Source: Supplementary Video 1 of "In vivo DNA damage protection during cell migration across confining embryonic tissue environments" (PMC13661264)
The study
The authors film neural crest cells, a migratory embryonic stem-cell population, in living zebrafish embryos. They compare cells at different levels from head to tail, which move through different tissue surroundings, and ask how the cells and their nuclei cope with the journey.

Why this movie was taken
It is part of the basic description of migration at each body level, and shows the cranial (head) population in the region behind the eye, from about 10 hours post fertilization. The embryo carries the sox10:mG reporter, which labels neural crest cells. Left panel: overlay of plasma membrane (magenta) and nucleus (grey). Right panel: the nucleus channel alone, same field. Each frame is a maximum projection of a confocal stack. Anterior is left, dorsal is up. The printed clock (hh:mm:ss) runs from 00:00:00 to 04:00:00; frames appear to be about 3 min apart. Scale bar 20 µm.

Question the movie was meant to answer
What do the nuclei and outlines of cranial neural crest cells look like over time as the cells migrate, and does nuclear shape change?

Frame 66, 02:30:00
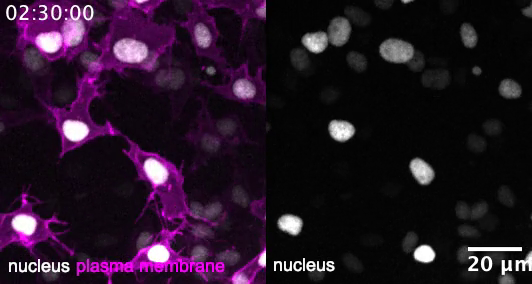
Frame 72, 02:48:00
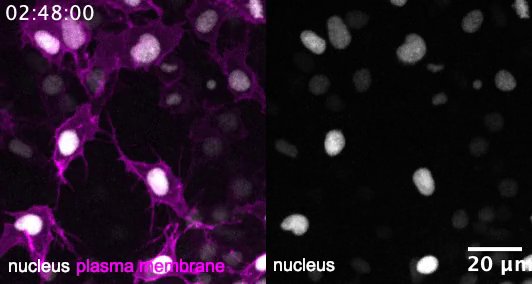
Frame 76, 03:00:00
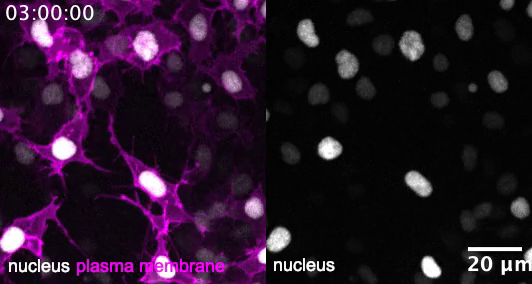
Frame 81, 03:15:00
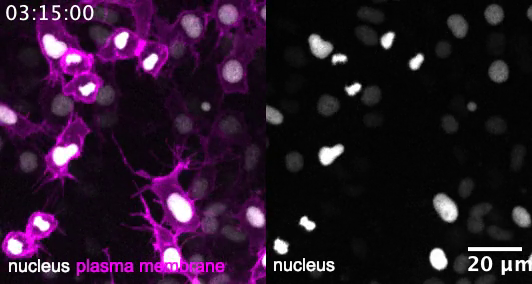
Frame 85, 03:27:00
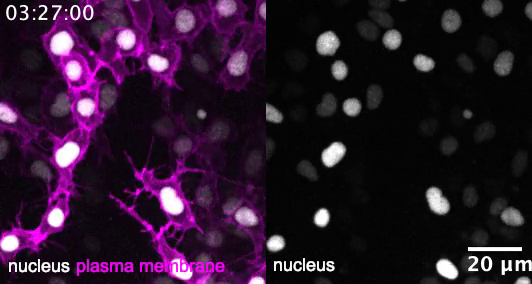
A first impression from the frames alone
A nucleus becomes an hourglass and recovers within about 10 minutes, just before mitosis. Frames show an oval that tapers ventrally (171-174 min), forms two lobes with a waist near 4 µm crossed by a bright membrane band (177), and is one shorter oval further ventral at 180; coarse chromatin follows at 183 and rounding at 186. This is the only clear passage-like constriction, and it is fast and reversible. Inference: the nucleus is pushed or pulled through a gap formed by other crest cells, yet the cell still enters mitosis minutes later. Either squeezing does not block mitotic entry, or G2 changes soften the nucleus and allow it. A second, overlapping nucleus could mimic the lower lobe, as overlap did for the paired nuclei early on.

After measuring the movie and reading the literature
Nucleus pinches, recovers, then the cell divides
In a zebrafish head crest cell one nucleus is briefly drawn into an hourglass as it moves, rounds up within minutes and then divides; in the same movie five of eight dividing nuclei, this one included, were dented shortly before division.

What could not be tested comes first. Depth needs the original stacks; softening and force need reporters or perturbation; a matched comparison with non-dividing nuclei was not run; and the paper's figures were not available.

The hourglass itself is real, in one cell. A plain oval nucleus tapers ventrally, becomes two-lobed at 177 min, is a shorter notched oval at 180, round with coarse chromatin at 183 and condensed at 186, then divides. Circularity falls from 0.92 to 0.70 and returns to 0.95. The waist is about 4 um but shallow, because the leading lobe is itself only 4-5 um wide.

Two overlapping nuclei are unlikely: the taper develops smoothly, and no spare nucleus is visible before or after. The signal evidence is less clean. The raw total at the hourglass is close to that before, but the ratio to a neighbour peaks there (0.96, against 0.77 earlier and 0.87 after). That neighbour also dims and becomes somewhat peanut-shaped in the same frames without dividing, so a shared mechanical or optical influence is not excluded.

The nucleus moves about 10 um ventrally in 15 min, fastest as it rounds up. A membrane arc meets the waist and the leading lobe lies in a narrower process. Whether other crest cells form a gap cannot be decided from a projection, and the paper measures the cranial space as wide.

The first reader's 'only' event has company. Traced back from coarse or condensed chromatin, five of eight measurable divisions in this embryo, the target included, reach solidity of 0.90-0.92 six to twelve minutes earlier. Fifteen of 47 late frames are below 0.94, against 2 of 124 earlier frames. Three of eight do not show it convincingly. The pattern was noticed before it was tested, and nuclei without a recorded division also dent. In the anterior trunk movie, one of five divisions examined by eye is clear, two are slight and two unusable.

The first reader's 'either squeezing does not block mitosis, or G2 softens the nucleus' is thus only partly supported: the timing fits a nucleus that is easily deformed near mitosis, but softening was not measured. HeLa nuclei dent in late G2 and prophase (PMC10338514), and S/G2 nuclei are softer (PMC6627020). The source text treats cranial nuclei as essentially isotropic and, in passages read, does not relate their deformation to mitosis. This is a new case of a known kind, and a reason to record cell-cycle stage when scoring nuclear deformation here.

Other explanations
1) Pre-mitotic denting alone, without an external constriction (inward fluctuation, or motor pull). For: timing shared with D, F, G, H. Against: taper, leading lobe, 10 um shift. About 20%.
2) Squeeze between other crest cells, cell cycle incidental. For: membrane arc at the waist, fastest step at recovery; the non-dividing neighbour deforms at the same time. Against: paper measures the cavity as wide; edges may be the same cell's or at another depth. About 22%.
3) Two overlapping nuclei. For: neighbour-normalised signal peaks at f75. Against: smooth taper over 73-75, raw signal at 75-76 close to that before, no spare nucleus before or after, one metaphase plate. About 4%.
4) Tilt, drift or projection artefact. For: common brightness dip at f72-74 and neighbour's simultaneous shape change. Against: two dim nuclei below stay oval; two-lobed form persists as a notch at 76. About 4%.

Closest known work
Nearest, opened in part: PMC10338514. HeLa nuclei show increasing inward fluctuations in late G2/early prophase, growing into dramatic deformations before envelope breakdown. Same: transient pre-mitotic denting. Left as new: micrometre-scale dents in migrating embryonic crest in vivo, 5 of 8 divisions in one embryo, and one hourglass with a 10 um shift.
PMC6627020 (opened by keyword): S/G2 nuclei softer than G1 (modulus down 23%); speed peaks at nuclear recoil. Same: fastest step at recovery. Differs: tumour cells in gels; not about subsequent mitosis. It also reports slower S/G2 migration in confinement.
PMC13661264 (source, opened): trunk nuclear deformation under confinement.
Abstract only: PMC13434721 (condensation raises envelope tension, mitotic entry), PMC2850381 (G2 dynein at nuclear pores), PMC10617605 (C. elegans nuclei through constrictions in vivo).

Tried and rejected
Automatic linking of all nuclei: identities swap at contacts, so not used for timing; several tracks without mitosis still had frames below 0.93. Eight divisions were retracked backwards from hand seeds; A starts too late to test. Post hoc binomial p 0.0009 (7 of 8 minima in the window) is not relied on: dropping the last frame leaves 6 of 8, B's minimum is trivial, and D has only 12 frames. Signal dip at f72-74 rejected as biology because the neighbour dips too. dim2 rejected at f77 (tracker jumped to the target).
Not run: matched non-dividing control, quantification in other movies, depth test (needs the z-stacks).

